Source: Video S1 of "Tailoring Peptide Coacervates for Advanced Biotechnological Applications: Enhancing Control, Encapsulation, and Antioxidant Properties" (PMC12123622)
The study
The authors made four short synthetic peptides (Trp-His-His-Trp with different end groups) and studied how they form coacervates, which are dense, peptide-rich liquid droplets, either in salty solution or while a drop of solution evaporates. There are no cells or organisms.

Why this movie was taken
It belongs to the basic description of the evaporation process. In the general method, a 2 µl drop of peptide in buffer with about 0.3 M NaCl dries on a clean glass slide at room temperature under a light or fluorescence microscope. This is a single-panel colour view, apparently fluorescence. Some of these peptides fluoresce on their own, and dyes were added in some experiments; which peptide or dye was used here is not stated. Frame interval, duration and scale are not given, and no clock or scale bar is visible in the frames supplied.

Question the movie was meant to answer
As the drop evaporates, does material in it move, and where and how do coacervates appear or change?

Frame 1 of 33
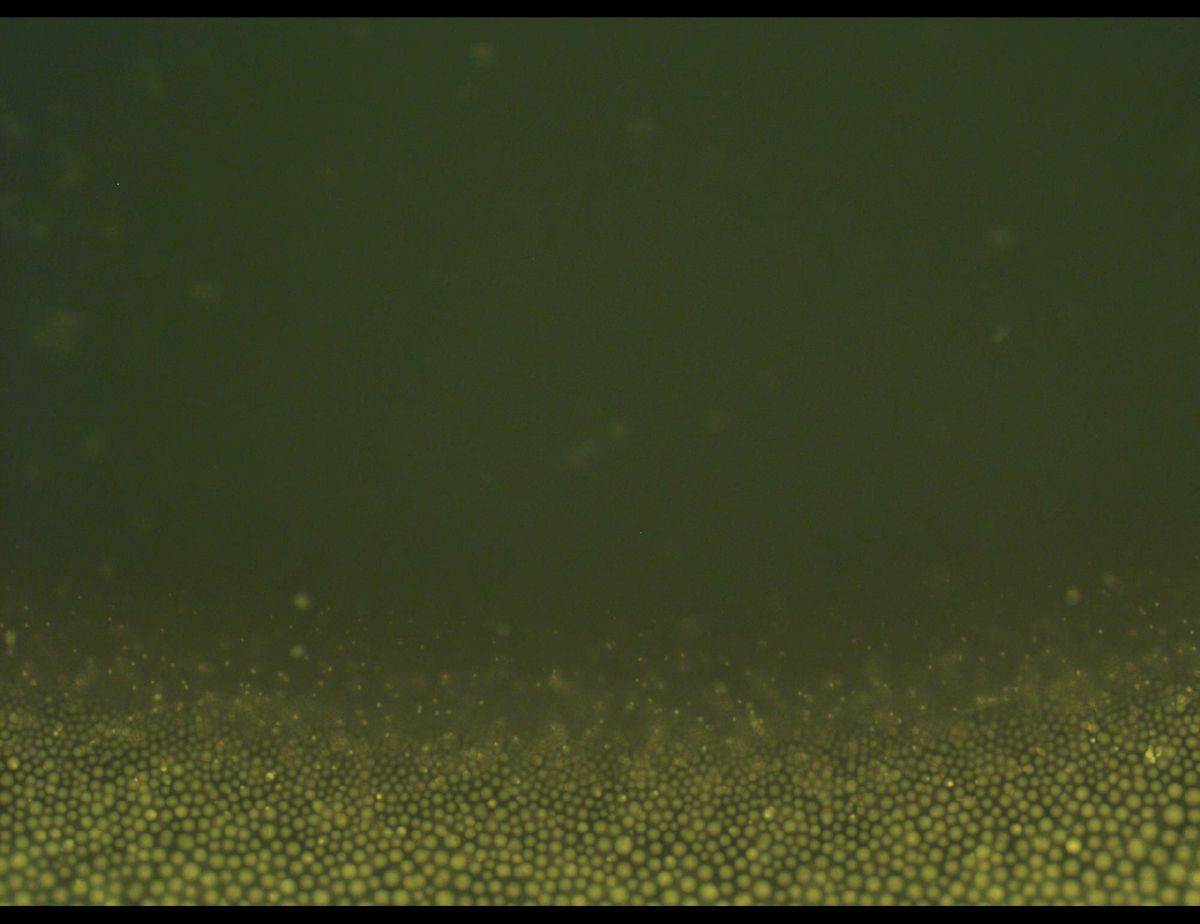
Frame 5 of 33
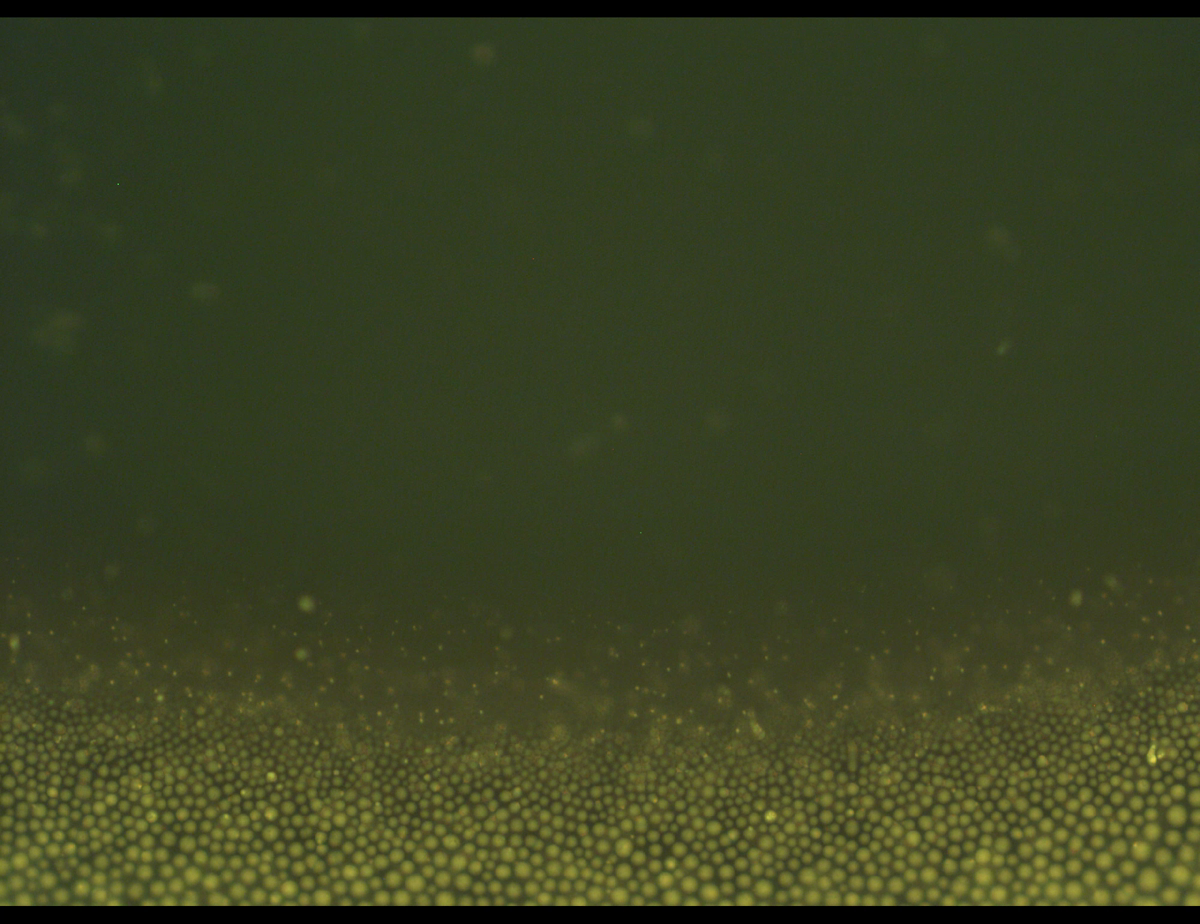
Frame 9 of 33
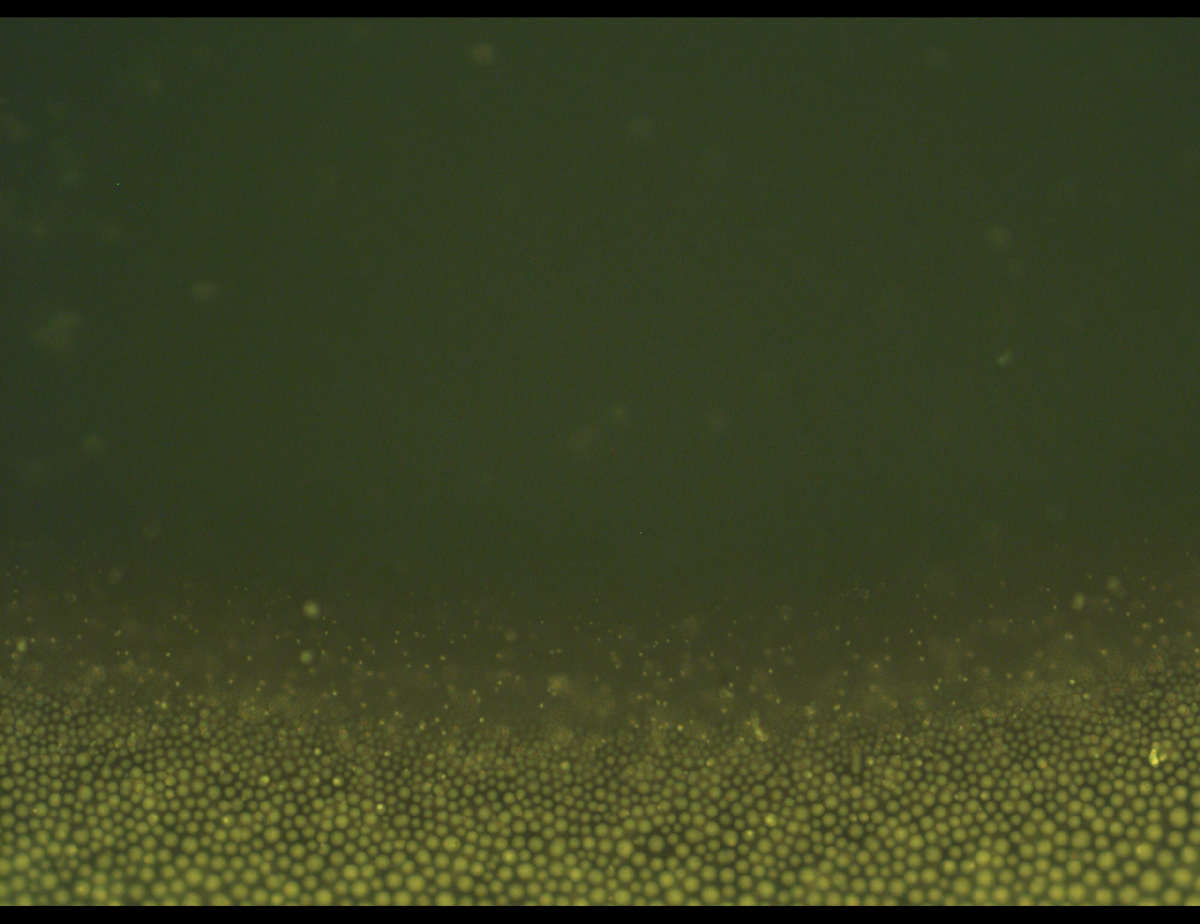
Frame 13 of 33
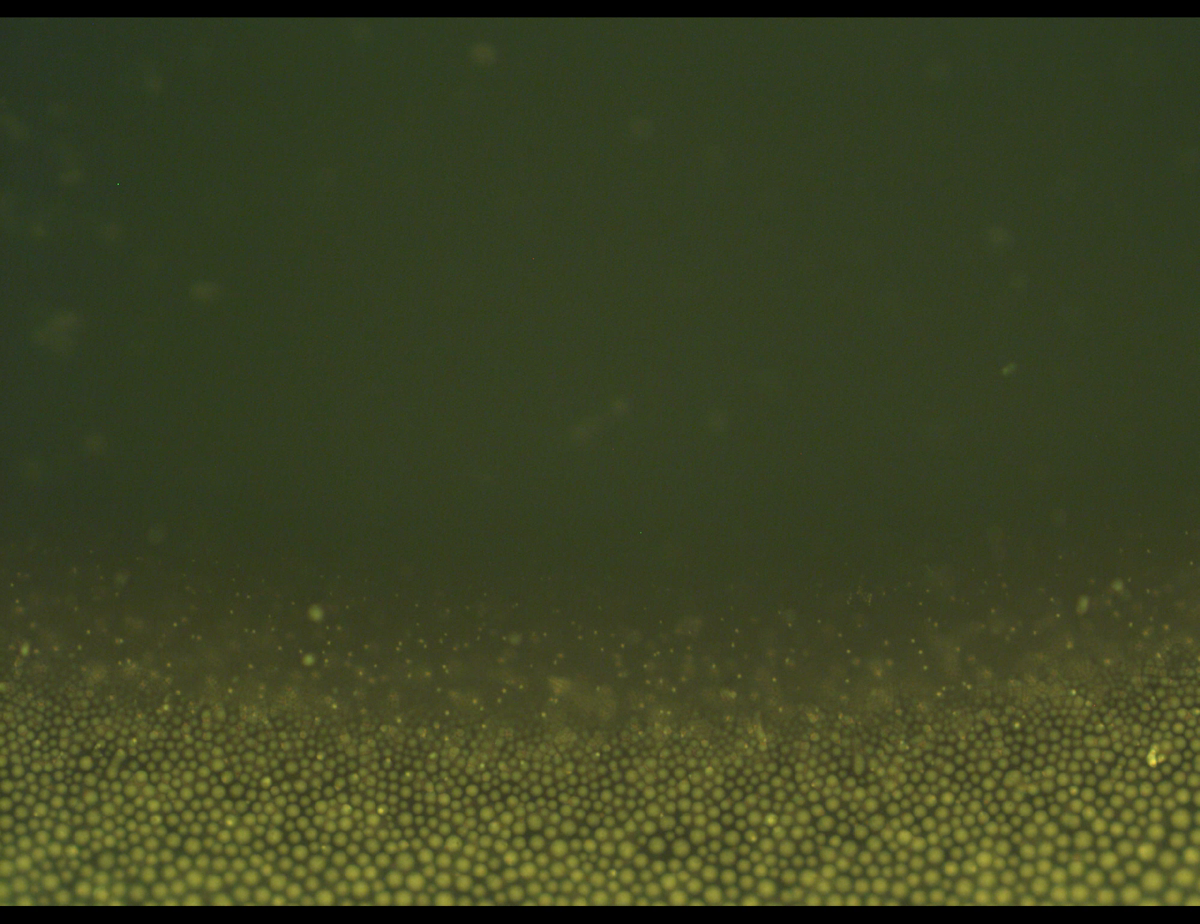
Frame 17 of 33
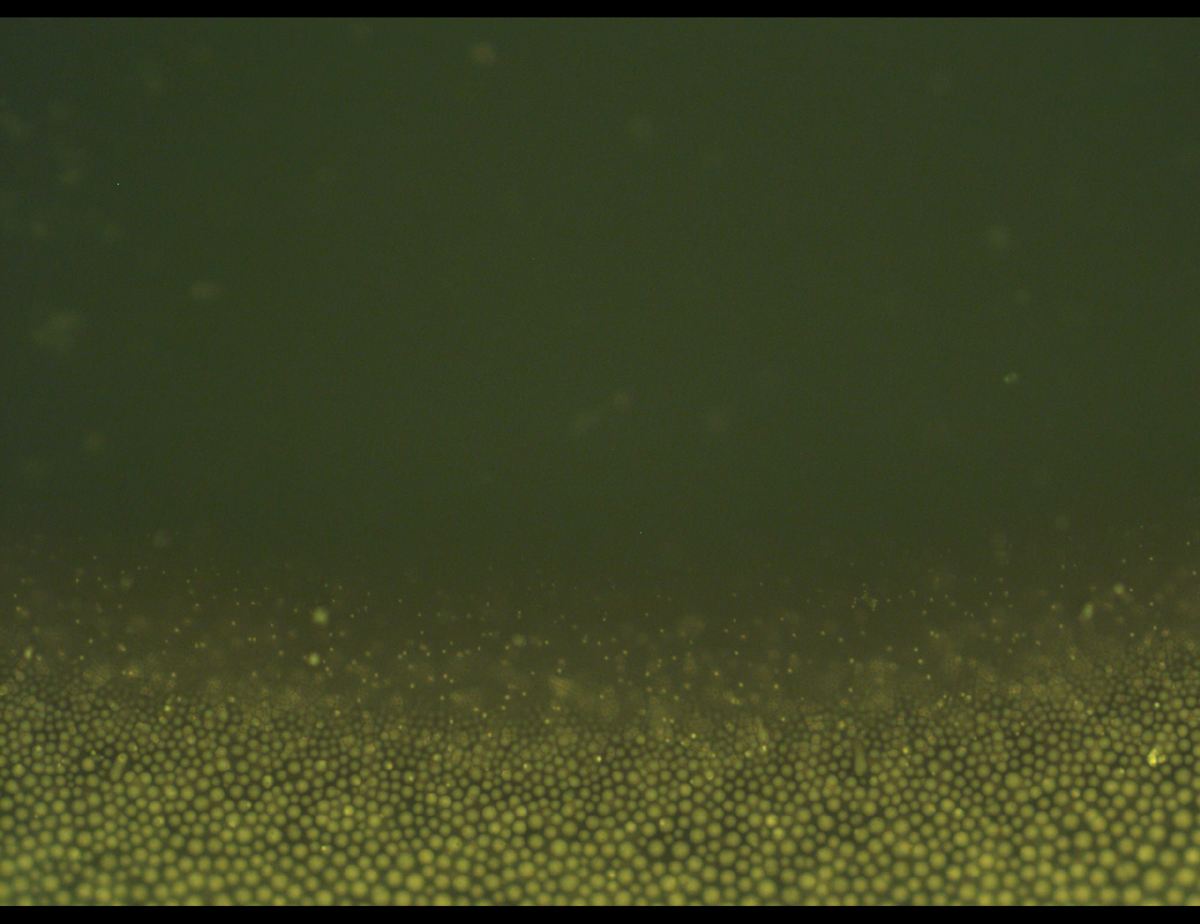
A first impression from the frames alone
The condensation front advances upstream against the flow that carries its own coacervates. Seen: established specks and the two fringe droplets drift outward, yet the speck limit and the packed edge both move inward by several packed-droplet diameters. New specks first appear faint and then brighten. Established: evaporation concentrates solute most strongly near a pinned rim, so a threshold contour can sweep inward. Inference: new coacervates condense locally faster than flow removes them, so the visible front is a moving saturation contour and not a body of transported droplets. This differs from carriage of rim-born droplets inward by surface-tension-driven flow.

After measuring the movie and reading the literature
Droplet-forming front creeps inward while its droplets drift outward
In one movie of a drying peptide drop, tiny peptide droplets drift outward toward the rim, yet the line where they first become visible moves inward, probably because new droplets keep growing into view farther in.

Two things are not settled, so they come first. No depth or concentration measurement exists here, so the cause is untested. And the test separating growing droplets from droplets entering focus came out mixed.

What is seen is clear. In one drying peptide drop, a band of coacervates lies toward the rim with clear liquid inside it. In all three thirds of the field, the limit of visible specks moves inward by 76-93 pixels over 33 frames. Yet 263 of 275 newly seen specks drift outward. The packed edge also ends farther inward, but unevenly: it stalls or briefly retreats in two thirds at some thresholds. Static marks and a steady background argue against drift or gain.

Transport of visible droplets cannot supply this advance. Counts above a fixed line rise from 23, 33 and 19 to 93, 117 and 102 although flow removes specks. Each new speck brightens: its light within eight pixels goes from 144 to 317 in ten frames, and the fringe as a whole gets brighter. That favours more peptide-rich material over refocusing alone. But specks leave a faint, broad trace before detection and sharpen afterward, between the growth and refocus simulations, and speed varies with colour, suggesting several depths. Focus entry therefore probably contributes.

The best account is a moving threshold for growth to visible size, with evaporation enriching peptide and salt. Saturation is an inference. So is local birth: invisible nuclei may form upstream and grow while carried outward, which this movie cannot exclude. The first reader's 'condense locally' is thus only partly supported. Movie S3 shows an inward advance of 20-76 pixels, depending on the measure, beside a nearly still pack, but its fringe is too blurred to track and pile-up was not excluded. The opposing motion rests on one movie.

The source titles this movie capillary flow and draws small droplets travelling to an enriched rim. In the text read and Figures 3, 4, 6, S2-S3, S7-S8 and S11-S12, no inward front appears. Inward fronts in drying drops are known. The nearest opened paper, on liquid-crystal drops, shows one advancing as new domains nucleate at its edge. In PEG/dextran drops the compartments themselves move in. What remains new is direct counter-motion of front and droplets in a peptide coacervate. It is a modest new case of a known kind, useful mainly as a warning that a front's direction need not be its droplets' direction.

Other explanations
1. Specks enter focus from another layer (the reader's refuter). For: broad pre-detection light, narrowing after detection, colour-speed correlation, blurred clouds in the fringe. Against: 263 of 275 new specks move outward, so no inward-moving layer is seen; their light roughly doubles; region-wide light rises. As the main cause about 15%; as a contributor more likely than not.

2. Sub-resolution droplets formed upstream, carried out and growing into view. For: faint signal several frames before detection; a visible speck drifts outward at about 2 px/frame far upstream. Against: nothing here excludes it. The visibility threshold must still move inward, so it changes where droplets are born, not the front. About 40%, compatible with the best explanation but against the reader's 'condense locally'.

3. Inward carriage of rim-born droplets by surface-tension flow (as in PMC8160217). Against: outward velocities. Below 3%.

4. Pile-up of arriving coacervates. May explain much of the packed-edge advance, and the S3 advance was not separated from it. It does not explain the isolated-speck limit or rising upstream counts. About 5% as sole cause.

5. Drift, gain, focus change or detection bias. Against: static marks, flat background, agreement at four brightness thresholds. Below 3%.

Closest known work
Nearest: PMC5460001 (opened), drying liquid-crystal drops: a nematic front moves inward from the edge, and tactoids nucleate in the isotropic liquid at that boundary and merge into it. Same kind of front. Differs: material, and the flow along the glass is inward there.

PMC8160217 (opened), PEG/dextran drop: separation starts at the rim and the front moves inward linearly in time. Differs: the compartments themselves move to the centre, attributed to Marangoni flow. Here droplets move outward.

PMC13648271 (opened), Pluronic/salt: outward tracer flow feeds phase separation at the edge. Differs: receding contact line drags clusters inward.

PMC10847435 (opened): packed rim held at a flow stagnation ring; no advancing front in the passages read.

PMC8954583 (opened): PEG/dextran ring and strings from a receding line.

PMC11632657 (not opened): gelation along an annular front.

Tan 2016 ouzo drop: cited in PMC8160217, not found; a lead only.

Left as new: direct counter-motion of front and droplets, in a peptide coacervate drop, in one movie.

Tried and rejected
- Block phase correlation in the fringe mixes slow clouds and fast specks (0.6-1.3 px/frame); single-speck tracks used instead.
- The centre 6th-speck limit was contaminated by isolated features at y about 449; deeper ranks used.
- The larger fringe droplet as refocus control: width 12.6→10.5 px but flux 7398→13054, so not clean; trackers for two others jumped.
- First synthetic test used a clear background and known positions and overstated the case for growth; replaced by a check, which weakens it.
- The simulated refocus rate and flux are chosen, not measured; other choices could fit better or worse.
- The material-line count (1.8 px/frame) overstates births near the dense band; fixed-line counts preferred.
- An earlier draft gave the S3 advance as 37-60 px; a check gives 20-76 px depending on measure.
- In S3 some left windows, near the bright rim, gave noisy shifts (sd to 0.57 px) and were not used.
- A speck cluster brightening near x=865, y=597 may be debris; not pursued.
- First import failed.

